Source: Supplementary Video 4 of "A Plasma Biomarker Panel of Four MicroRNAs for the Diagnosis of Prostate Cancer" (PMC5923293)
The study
The authors measure microRNAs in plasma from prostate cancer patients and healthy controls, then transfect prostate cancer cell lines with a synthetic mimic of one of them, miR-152-3p, to test its effect on proliferation and migration.

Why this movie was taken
It is one of a pair (Videos 3 and 4) of scratch wound assays on LNCaP cells, one with miR-152-3p mimic and one with a non-targeting control mimic. The paper does not say which is which, so the treatment here is uncertain. A confluent monolayer in a 96-well plate was given aphidicolin for 1 hour to limit division, scratched with a pin tool, then transfected. Label-free, single-panel IncuCyte imaging every 2 hours for 72 hours; printed clock from day 0, 0:00 to day 3, 0:00. Scale bar 300 µm. The darkened sides appear to be a software overlay marking the area outside the initial scratch (inferred, not stated). No fluorescent marker.

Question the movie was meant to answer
How do the cells and the scratched area change over three days under this treatment, for comparison with the other movie of the pair?

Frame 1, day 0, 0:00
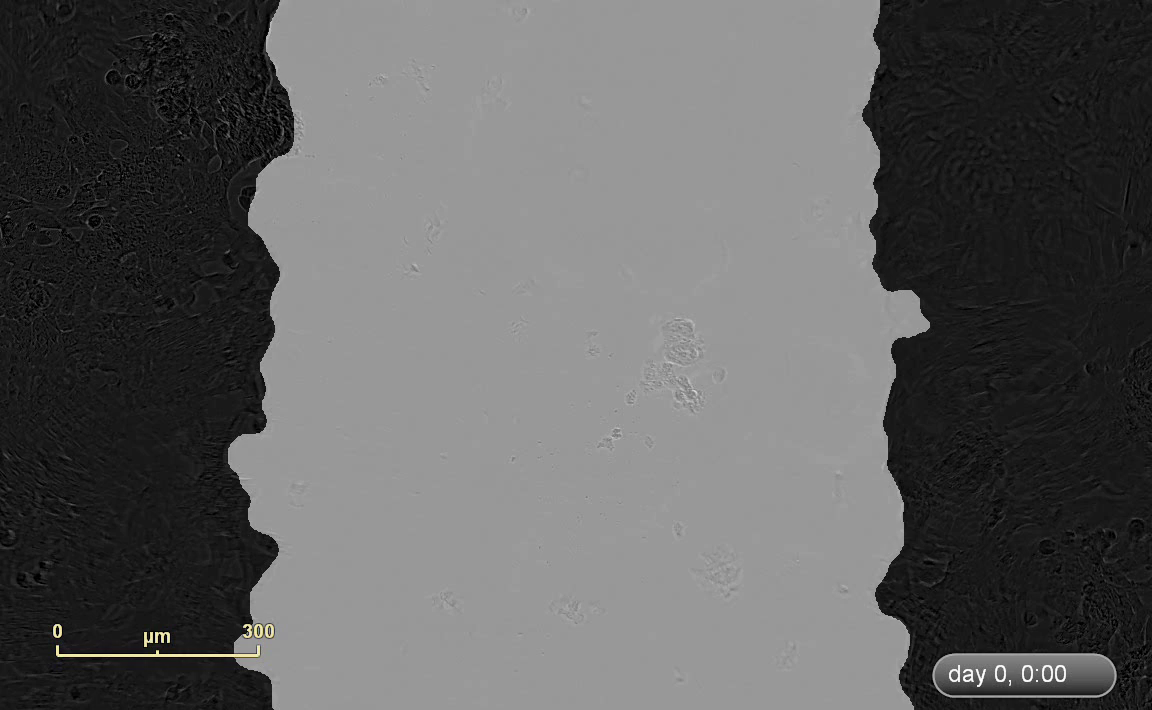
The LNCaP cells, an epithelial line from a lymph node metastasis of prostate cancer, have just lost a strip of their monolayer, and the sheets on both sides now have a free edge. The bare gap is roughly 900 µm across. Inside the masked margins the sheets look mostly continuous, with small open pockets and a few rounded cells that could be loosely attached, dividing or dying. Much of this first frame is out of focus, so cell shape and alignment, and any thin protrusions at the edge, cannot be judged.

In other epithelia, loss of neighbours frees edge cells from contact restraint. They extend Rac- and actin-driven lamellipodia, grip the substrate through integrins and pull followers along by cadherin junctions. LNCaP cells are known to attach weakly to culture plastic (PMC4223027), so closing a gap this wide would be demanding.

The experiment asks whether miR-152-3p, loaded into Argonaute to repress target mRNAs, alters that response; this well may hold the mimic or the control. Aphidicolin blocks replicative DNA polymerases, but reversibly, so a one-hour pulse may not exclude division over three days, and cells already past S phase could divide at once.

The jagged border probably reflects where the pin tore the sheet. Granular clumps and faint patches within the gap are probably detached cells, fragments or adherent remnants; any survivors could seed filling from inside.

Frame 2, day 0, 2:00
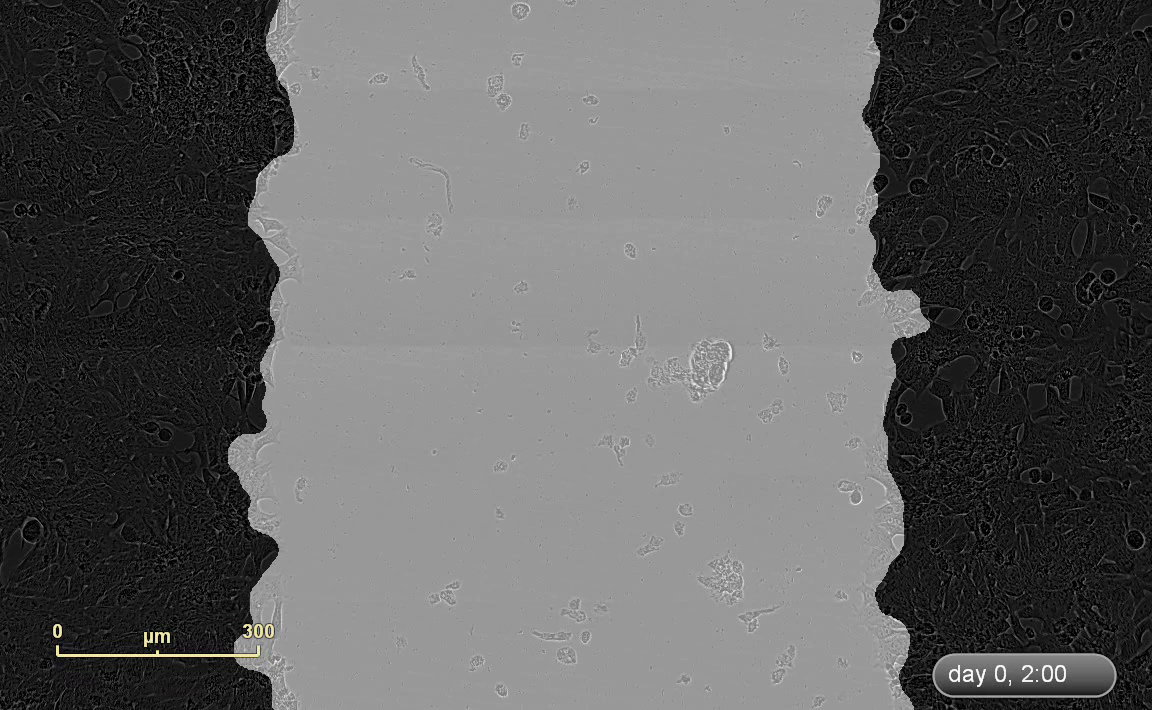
The cells at both free edges appear to be spreading into the wound. Flattened cell bodies and thin protrusions reach roughly 20 to 40 µm past the initial scratch boundary. Probably Rac- and Arp2/3-driven actin assembly pushes these margins out while new integrin adhesions anchor them. Time zero was too defocused to show thin lamellae, so how much of this is new growth is uncertain. The concave arcs between anchored tips suggest tension in actomyosin bundles along the edge. The reach is patchy, and nearly all of the gap remains open.

Division seems to be under way despite the aphidicolin pulse. Several tightly apposed pairs of equal, round cells sit within both sheets, as expected late in cytokinesis. Cells already in G2 or mitosis would not need the blocked polymerases.

Inside the gap, some of the remnants look like attached cells: several are spindle-shaped or carry long, thin processes, so survivors could help fill the wound. The large central clump looks more rounded, perhaps because its cells are pulling together.

Two hours is probably too soon for a transfected mimic to deplete target proteins, so this is most likely the cells' immediate wound response.

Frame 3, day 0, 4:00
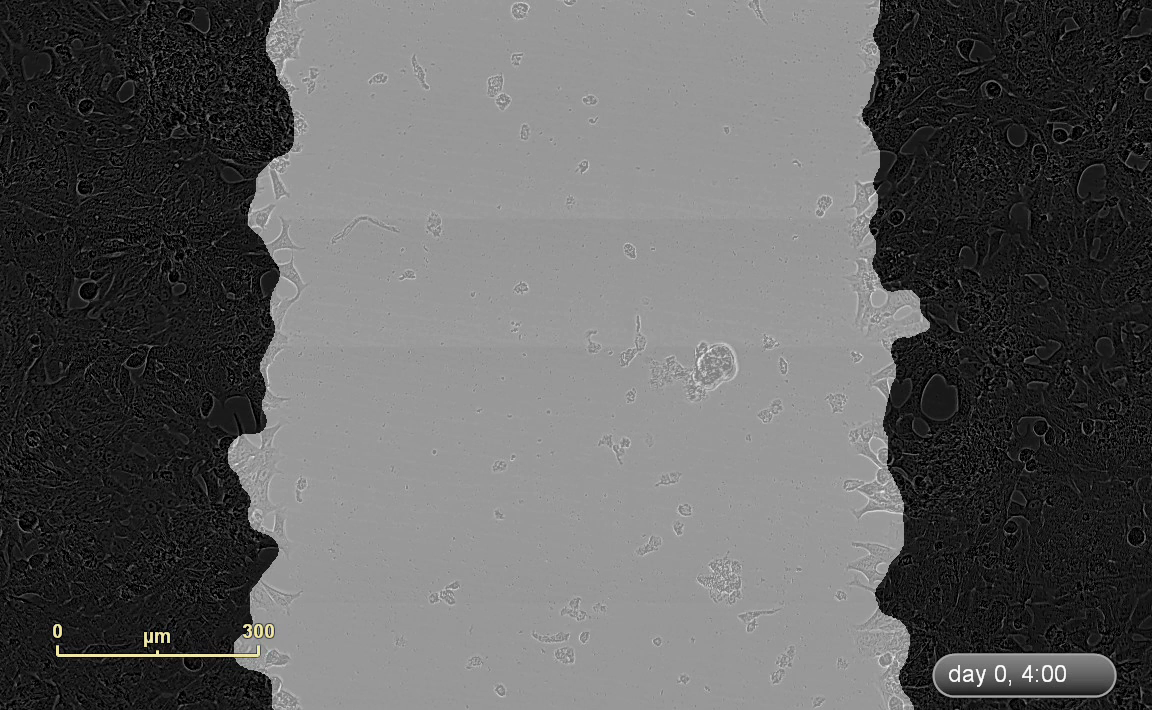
The wound margin is shifting from broad spreading toward pulling by individual leader-like cells. On both sides edge cells have become pointed, many ending in tapering processes, with the furthest tips now about 40 to 80 µm past the initial scratch line. Smooth concave arcs between tips and rounded openings just behind the front suggest contractile cells pulling against neighbours and substrate, with only partial cohesion. Bare patches within the sheet also change shape, so rearrangement is not confined to the front row.

One of the longest extensions appears to have joined a previously isolated cell pair near the edge, so its reach is not all migration.

Most remnants inside the gap stay put, which weakens the idea of active seeding so far. One long, thin strand shifted by roughly 100 µm or more and turned; it could be a motile cell, but may equally be loose material drifting. The central clump has rounded further, consistent with strong cell–cell adhesion or contraction.

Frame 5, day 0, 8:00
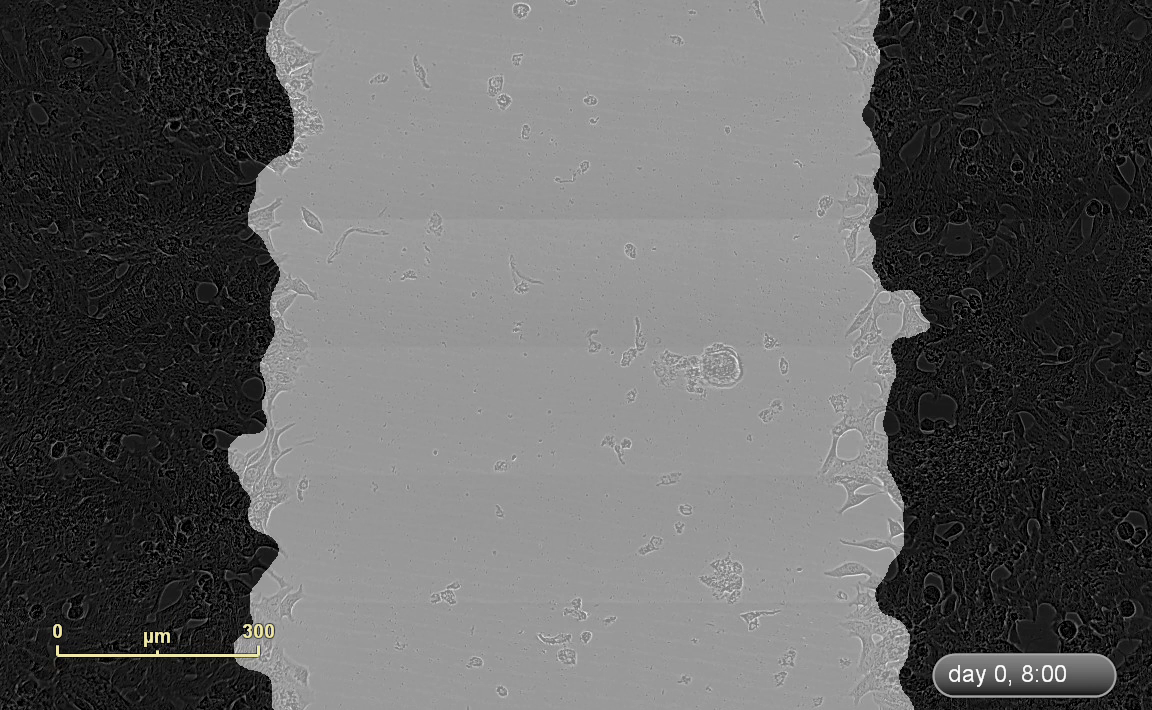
The wound response is spreading along more of both fronts, and the cells now advance partly as individuals. Stretches that were nearly bare now carry flattened edge cells, and the leading processes lie roughly 60 to 120 µm past the initial boundary, gaining at about 5 to 10 µm per hour. One spindle-shaped cell has separated from its edge into the gap, so cell–cell junctions probably yield to its traction. Elsewhere neighbours stay linked: one multicellular arch holds an enlarging opening, probably under actomyosin tension, and has reached a previously isolated remnant.

Edge cells are probably dividing. Midway, at 6:00, one cell at the clump-side margin was large, smooth and round with a band across its middle, like a metaphase plate, beside a tight doublet of equal round cells joined at a neck. Spread or elongated cells now occupy both sites, which fits mitosis and cytokinesis better than transient detachment. Cells already past S phase could divide despite aphidicolin.

Most remnants and the central clump stay put. The earlier strand has shifted only about 30 µm and has nearly stopped, while similar strands appear and vanish within two hours, favouring drifting material over a motile cell.

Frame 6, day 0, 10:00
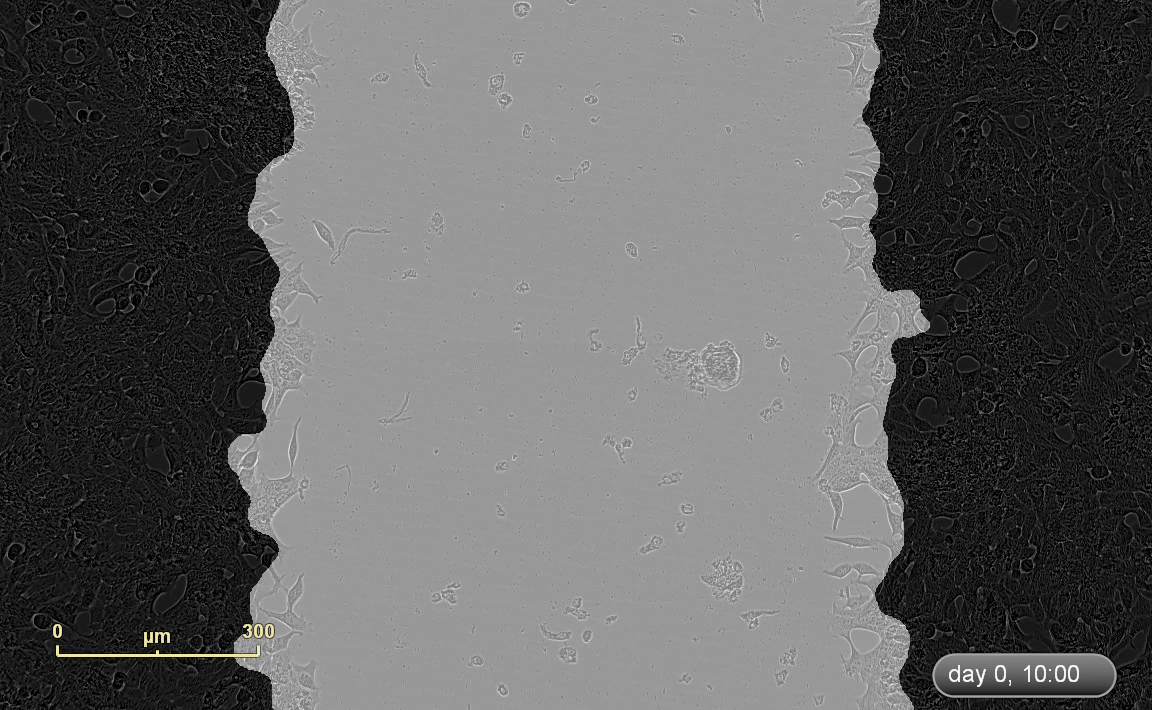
The wound edge spent these two hours reorganising more than advancing. Most leading tips gained only about 0 to 25 µm, and the gap remains almost entirely open. On one margin, separate forked cells have merged with neighbours into a broader, flatter sheet. The older opening above it has narrowed and is crossed by a thin process, while a larger arch has opened just below. Probably protrusion and new junctions seal one hole while actomyosin tension opens another, so pulling is not efficiently converted into forward movement.

The detached spindle cell on the opposite side moved about 30 µm, faster than its sheet but partly parallel to the edge, suggesting weak directional guidance. Nearby edge cells have also elongated along the wound, with bare substrate behind them.

Two linked cells now lie where one spindle cell was; division or contact between neighbours could explain this. One gap remnant lost its long extensions, either by retraction or because loose strands drifted away, weakening the evidence that it was a spread survivor.

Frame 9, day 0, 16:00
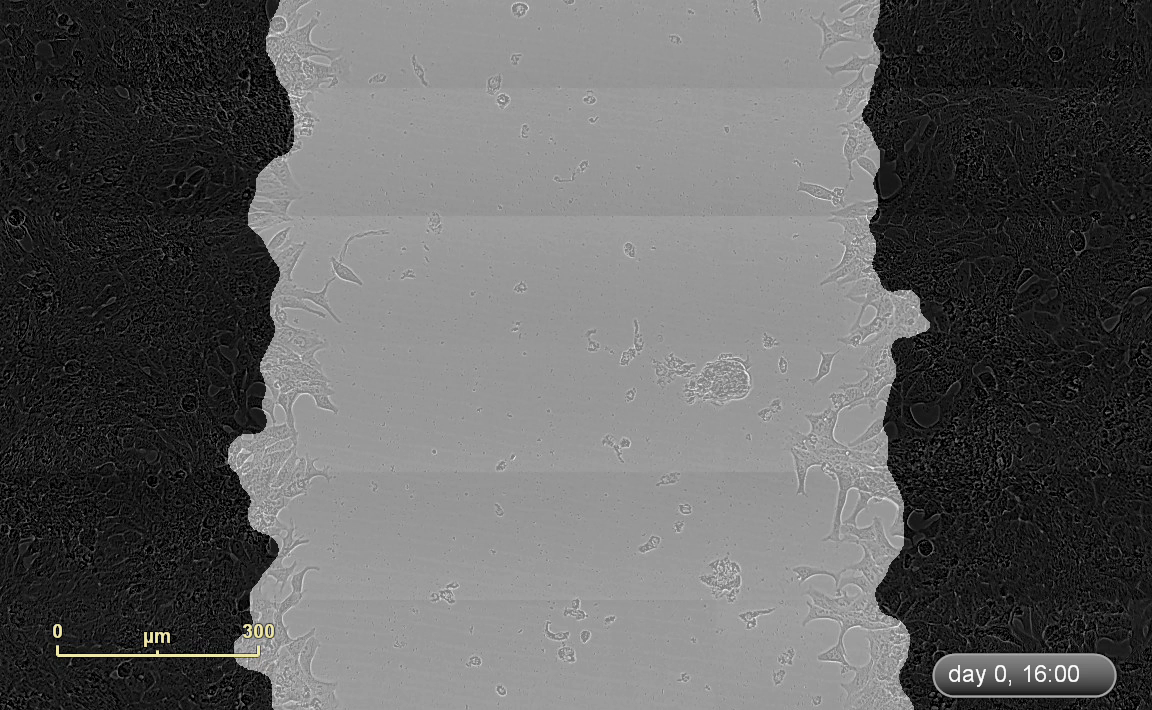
The wound edge has turned much of its rearrangement into advance: many leading processes gained about 25 to 50 µm in six hours, and the furthest lies roughly 145 µm past the initial boundary. Cells are also filling in behind these leaders. The bare pocket on one margin is now occupied by flattened cells, and the large lower arch opposite has been split into smaller openings by cells growing into it. The opening above that arch widened until 14:00 and has since begun to shrink, so cohesion and traction still compete.

A second cell has separated, leaving that margin and standing alone in the gap. The earlier spindle cell moved about 60 µm, again partly along the edge, while the curved strand beside it stayed put, suggesting that strand is not driving its movement.

Division probably continues. On the margin opposite the clump, an equal doublet of compact round cells at 12:00 had become spread cells by 14:00, and lower down two smaller cells lay where one edge cell had been, then elongated end to end. The central clump became broader and shifted slightly, perhaps loosening, but remnants still do not seed the gap. A mimic could plausibly be active by now, though this well alone cannot show it.

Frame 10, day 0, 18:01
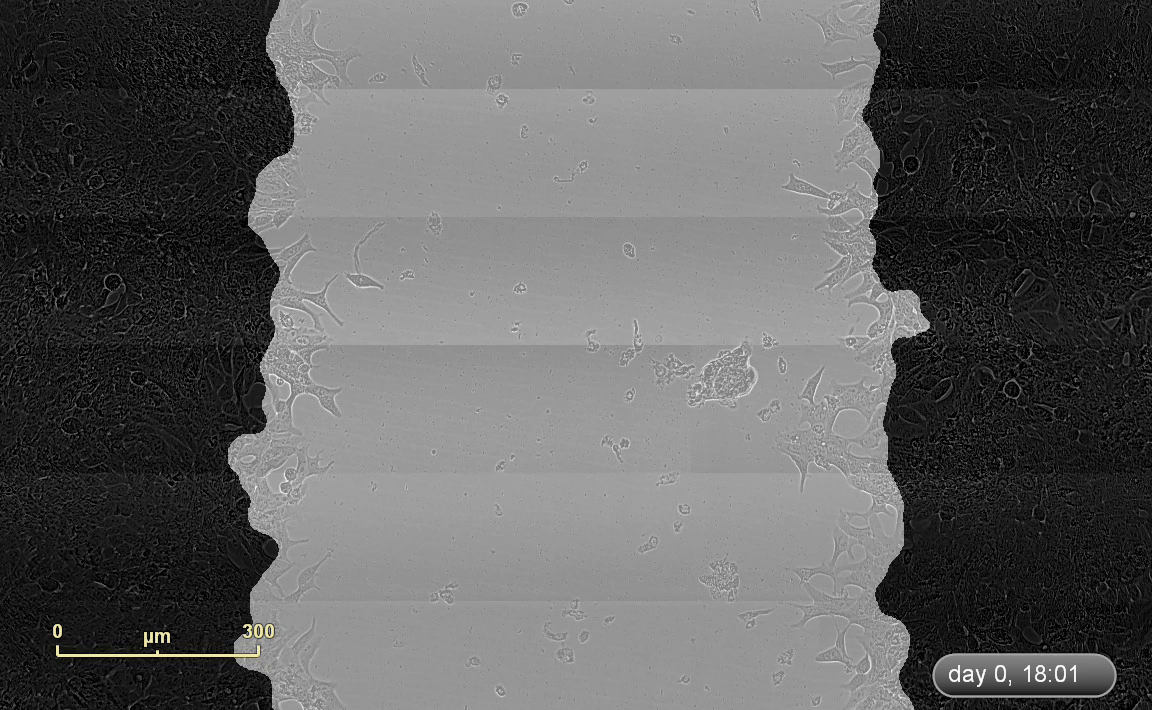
The central clump now looks alive and starting to spread. A thin, clear skirt of flattened membrane has appeared along its margin, and its top has drawn out to a point, probably as outer cells extend lamellae and grip the substrate. This revises my view that the remnants are inert, although the smaller ones remain fixed and no cell has left the clump.

At the nearby margin, the multicellular bridges have reorganised. One long arm has retracted, and flattened cells have narrowed the opening above it by about a third, so sealing is gaining there although a rounded hole roughly 35 to 40 µm wide persists. The lone cell on that side moved about 20 to 30 µm along the edge and now appears to touch the sheet.

On the opposite margin, two adjacent round cells have appeared in a newly opened pocket, another possible division. Several leaders gained roughly 15 to 35 µm, others almost nothing. The opposite spindle cell turned and moved about 30 µm into the gap. Its curved strand pivoted with it, so the two may be attached after all, as a trailing process or dragged material.

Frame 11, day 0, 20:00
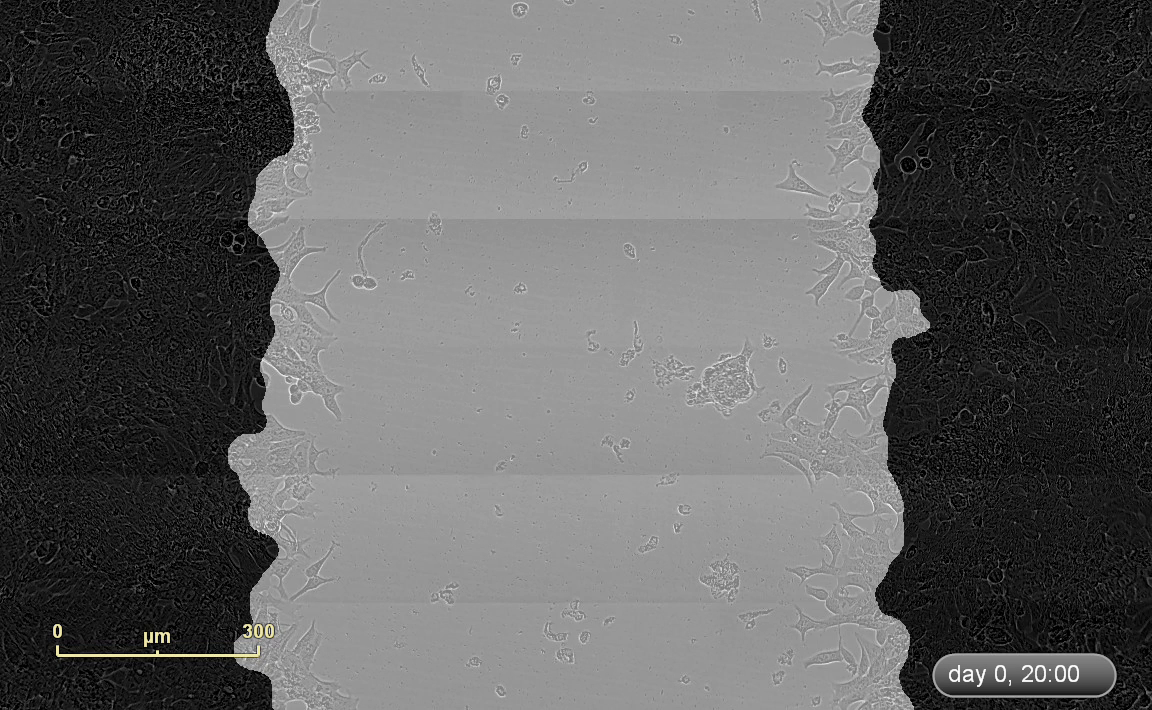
The spindle cell that left its sheet appears to have just divided. Its elongated body has been replaced by two compact, refractile cells pressed together, at almost the same spot. Paired rounding fits late cytokinesis better than a chance contact, as no neighbour was close enough to explain it; re-spreading of both would confirm it. The two round cells seen earlier on this margin have meanwhile spread. A cell out in open substrate thus joins the likely divisions already seen within the sheets and at their edges, so closure here probably mixes migration with proliferation. The curved strand still meets the pair, favouring a trailing process or stuck material over drift. Rounded cells within both sheets and at one margin could also be dividing, but might be detaching.

On the opposite margin, several smaller, compact cells have replaced the broad arch, one trailing a thin process, perhaps through retraction or division. The lone cell moved about 35 µm toward the clump, while the sheet below gained only about 15 to 20 µm. The clump now has a sharper upper extension and a new side process, strengthening the case that it is alive, though no cell has left it.

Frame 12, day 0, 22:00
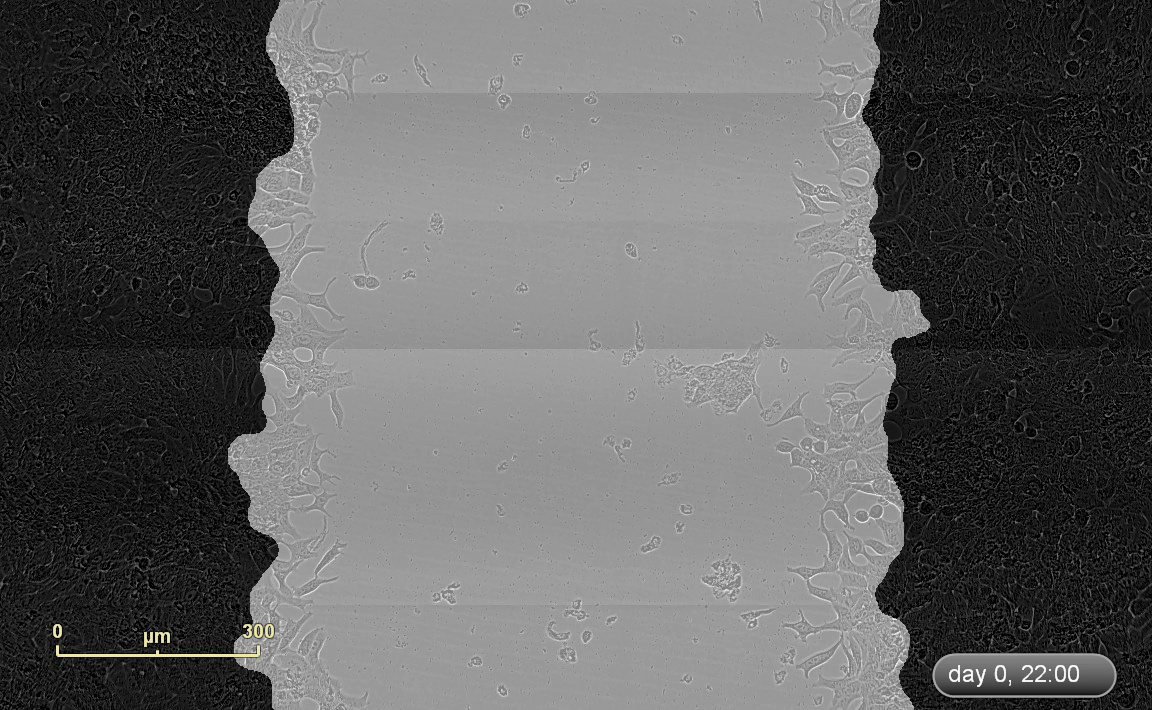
The central clump has gone from a rounded aggregate to a spreading island, confirming that it contains living, attached cells. Its outer cells have flattened into a sheet with angular corners and taut concave sides, fusing with the small remnant on its gap side. A new process of about 50 µm runs toward the wound margin, ending at debris or a small cell beside the lone cell, so a bridge may be forming. Integrin adhesion is probably overcoming the cell–cell tension that kept the clump compact. The other remnants remain unchanged.

The paired cells from the former spindle cell have not re-spread, so their division is still likely but unconfirmed. A new refractile pair near the opposite margin is another possible division. On the pair's own side, rounded cells in the sheet have given way to spread ones and some leaders gained about 10 to 20 µm. Across the gap, several leaders shortened into compact cells, leaving little net advance there.

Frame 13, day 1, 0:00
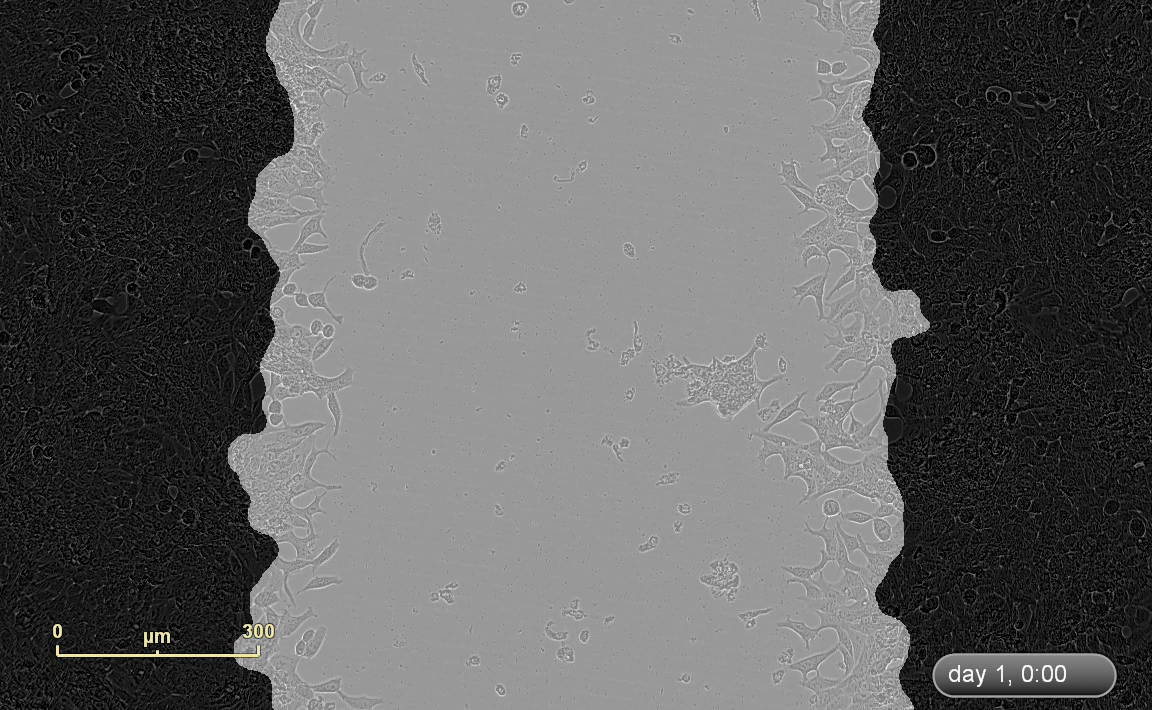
Cell division now appears to be contributing on a wider scale. Several new pairs of closely apposed, rounded cells have appeared along both margins and within the sheets, the geometry expected as daughters separate. This strengthens the view that some cells escaped or recovered from the brief aphidicolin block, although individual pairs could still be neighbours rounding together. The former spindle cell's daughters remain compact after four hours, so their re-spreading is slow or their division reading is incomplete.

On the clump's side, cells that had shortened at the nearest margin have flattened into a joined, arched sheet, and its leading tip gained about 40 µm. Their compaction was therefore temporary. The clump itself has become more star-shaped, adding processes toward that margin and away from it, which suggests that outer cells are probing and gripping in several directions. Its link toward the lone cell persists, but fusion with the sheet is not evident. Most other leaders gained little, and the small remnants remain fixed.

